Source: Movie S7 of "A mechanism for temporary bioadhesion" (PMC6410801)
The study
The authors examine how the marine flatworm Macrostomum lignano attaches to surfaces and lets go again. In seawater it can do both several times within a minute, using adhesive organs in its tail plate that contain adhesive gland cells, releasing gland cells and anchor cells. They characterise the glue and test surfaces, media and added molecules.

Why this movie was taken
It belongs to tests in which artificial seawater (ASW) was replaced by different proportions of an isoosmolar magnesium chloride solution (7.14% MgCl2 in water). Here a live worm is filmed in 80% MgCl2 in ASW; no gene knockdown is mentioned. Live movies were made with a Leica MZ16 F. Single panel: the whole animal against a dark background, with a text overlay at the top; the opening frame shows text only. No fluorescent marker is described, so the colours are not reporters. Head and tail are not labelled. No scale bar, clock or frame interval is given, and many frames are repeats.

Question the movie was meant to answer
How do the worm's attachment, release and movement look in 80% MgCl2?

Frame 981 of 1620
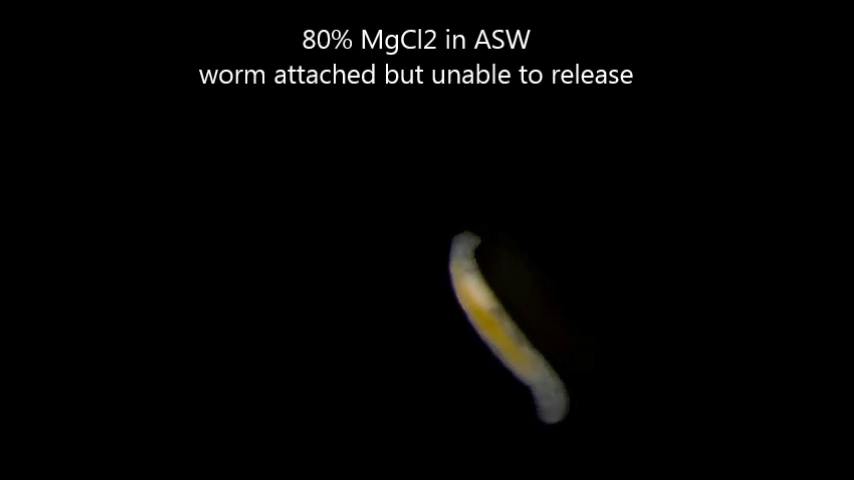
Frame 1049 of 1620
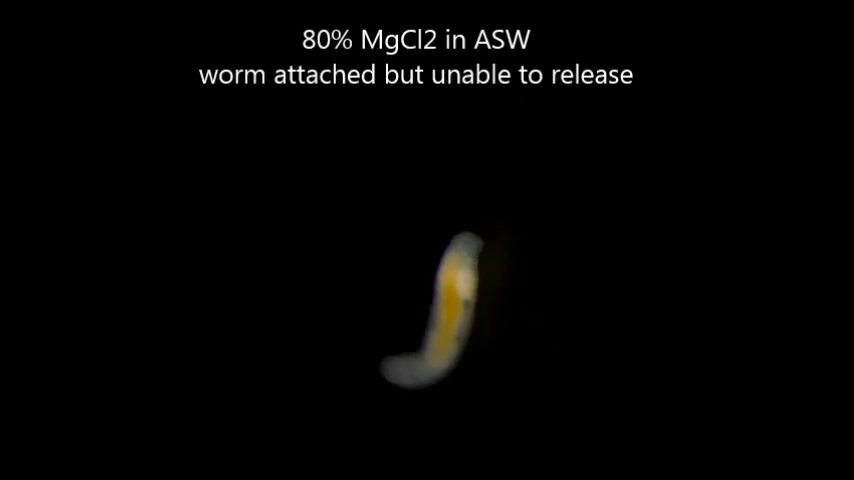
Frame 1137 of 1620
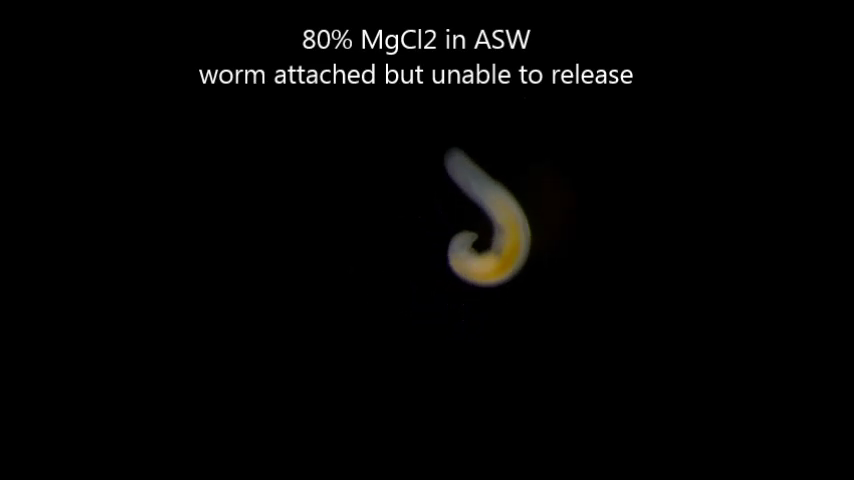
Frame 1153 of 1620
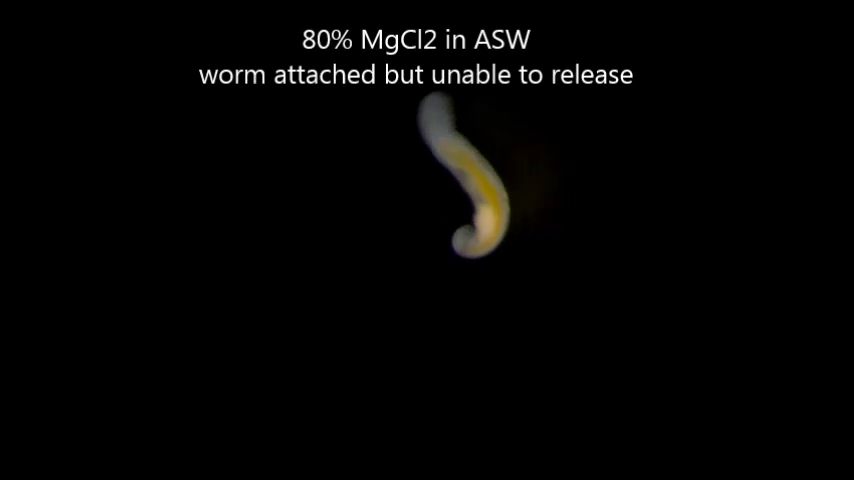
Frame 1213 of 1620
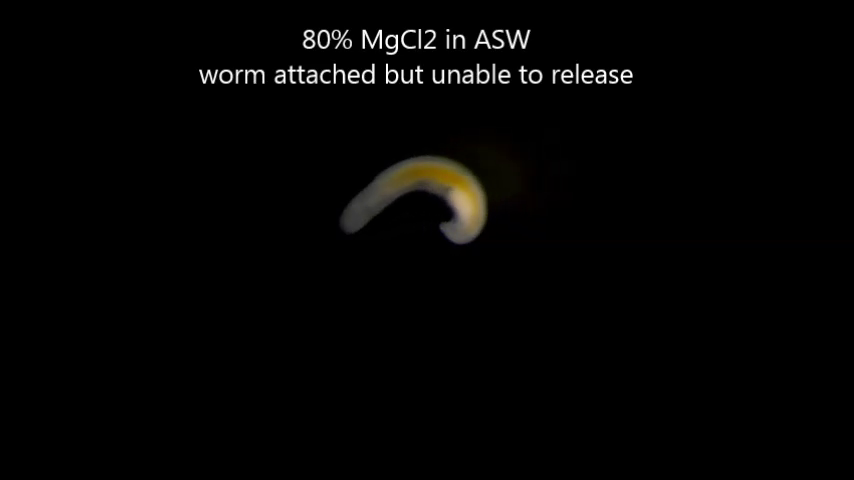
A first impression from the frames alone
The attachment geometry is lastingly reset between 1153 and 1213, by about the width of the plate. Seen: at 981 and 1617 the trunk runs in almost the same direction, but the tail end lies roughly a seventh of a body length away from its earlier place and the plate has a different angle and shape. It never returns to its former place, although the trunk does. The offset is comparable with the width of the plate rim at 861-1049. Inference: simple elastic twisting around an unchanged bond should reverse when the pose recurs. So some organs may have let go, the plate may have swung to a different glued corner, or it may have briefly detached and re-attached. If any organ released, the block on release in 80% MgCl2 is incomplete. The notes saw the shift; the matched-pose comparison, which makes it look permanent, is new.

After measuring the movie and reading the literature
Stuck worm's tail swings to a new position
One flatworm glued down by its tail in magnesium-rich seawater swings its tail plate into a new position that it keeps to the end of the clip, but the movie cannot tell whether any of the glue let go.

What cannot be settled comes first: the glue is never seen, the clip has no fixed mark on the dish, and only every third frame was available. The cause of the change below is therefore untested.

Macrostomum lignano sticks by about 130 small organs in a horseshoe under its tail plate. The source paper scores release per animal: none let go in 80% or 100% of the isoosmolar MgCl2 solution. In one of three stuck worms examined, the second of Movie S7, the tail plate takes up a new position once and keeps it.

This is seen. Early on the right corner of the plate stays within a few pixels of one place (median 1.8 px in the 69 of 123 frames that tracked well, 2.6 px in all), straying 5-9 px when the worm contracts or loops. As the trunk passes over the plate at 1153-1162, the hooked end disappears on the right and a tip appears on the left. It settles only at about 1426. At matched trunk poses the end of the tail is displaced by 11.5 px in 23 of 23 pairs, against 0.6-0.7 px within each period. All pairs come from one episode before and one after. The corner-to-tip distance is 27.5 px, about 13% of body length.

The best account, at about 40%, is a plate swinging on a small patch that stays glued. An area near (455-465, 233-240) is under the worm in 282 of 282 frames at a moderate threshold. In Movie S8 the same test keeps a common area in 3 of 3 attached stretches and loses it in 3 of 3 releases. Afterwards the tip moves on a clean circle of 19 px radius centred beside that area. Movie S6 shows a plate held near one corner, and an earlier paper says few organs are used at a time.

Measurements against it: the common area disappears at the highest threshold and would survive a short hop, which S8 does not test. The later circle does not fit the earlier positions: the tip at 1195 lies about 33 px from its centre. A rigid hinge fails, so stretch or tilt is needed, or part of the rim peeled (25%), or the tail briefly let go and re-glued nearby (20%).

Neither other stuck worm shows a comparable lasting shift, but that test is weak. The parts of the paper I read, with Figures 5, 6 and 7, do not mention the shift. Imaging the footprint from below would decide.

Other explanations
1. Partial peel: right-side organs let go, left ones hold (25%). For: the right corner stayed near its place through the first loop, then moved about 28 px for good; the later circle does not fit the earlier positions. Against: a stiff plate on a one-sided bond would also hold its corner; no organs resolved.
2. Brief complete detachment and re-attachment nearby (20%). For: the tip moves widely at 1159-1213, 33 px from the later pivot; the common-area test tolerates short hops. Against: no frame with the tail clear of the area in the 282 analysed.
3. Posture or projection only, bond unchanged across the whole rim (10%). For: depth is not resolved. Against: the two pose episodes differ by 11.5 px with nulls under 1 px.
4. Dish or camera shift, or edit (5%). For: no fixed mark. Against: smooth frame differences, changed shape and angle.

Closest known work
Nearest: PMC4016567 (opened by passages): only a few of about 130 organs are used per adhesion incident (personal observation). Same: a small bond within the plate. Differs: no MgCl2, no lasting swing. What is left as new is one example of a lasting plate swing in a worm that cannot release.
PMC6410801 (source, opened by passages): same movie; whole-animal release block, and S6 shows sequential use of organs.
PMC8621496, PMC6745481, PMC9229212, PMC4890501 (opened by passages): related adhesive systems; I found nothing on partial release or a plate pivot in the passages returned.

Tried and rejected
- Common-area test as proof of no release: not decisive. Tolerates short hops, lost at threshold 60, and empty for the dim attached first worm and for S9, so an empty result does not mean release.
- First S8 control windows for the second and third release: empty already at their start; re-run with proper windows.
- Rigid hinge about one fixed point through the whole event: fails.
- Fixed specks in the second clip: none, although the same measure finds them in the first clip.
- Automatic tip tracking at 1174-1213: jumped to other contour points; hand readings used.
- Matched poses before and after the first worm's sweep: none.
- Cannot be run here: footprint imaging, skipped original frames, a fixed dish mark.

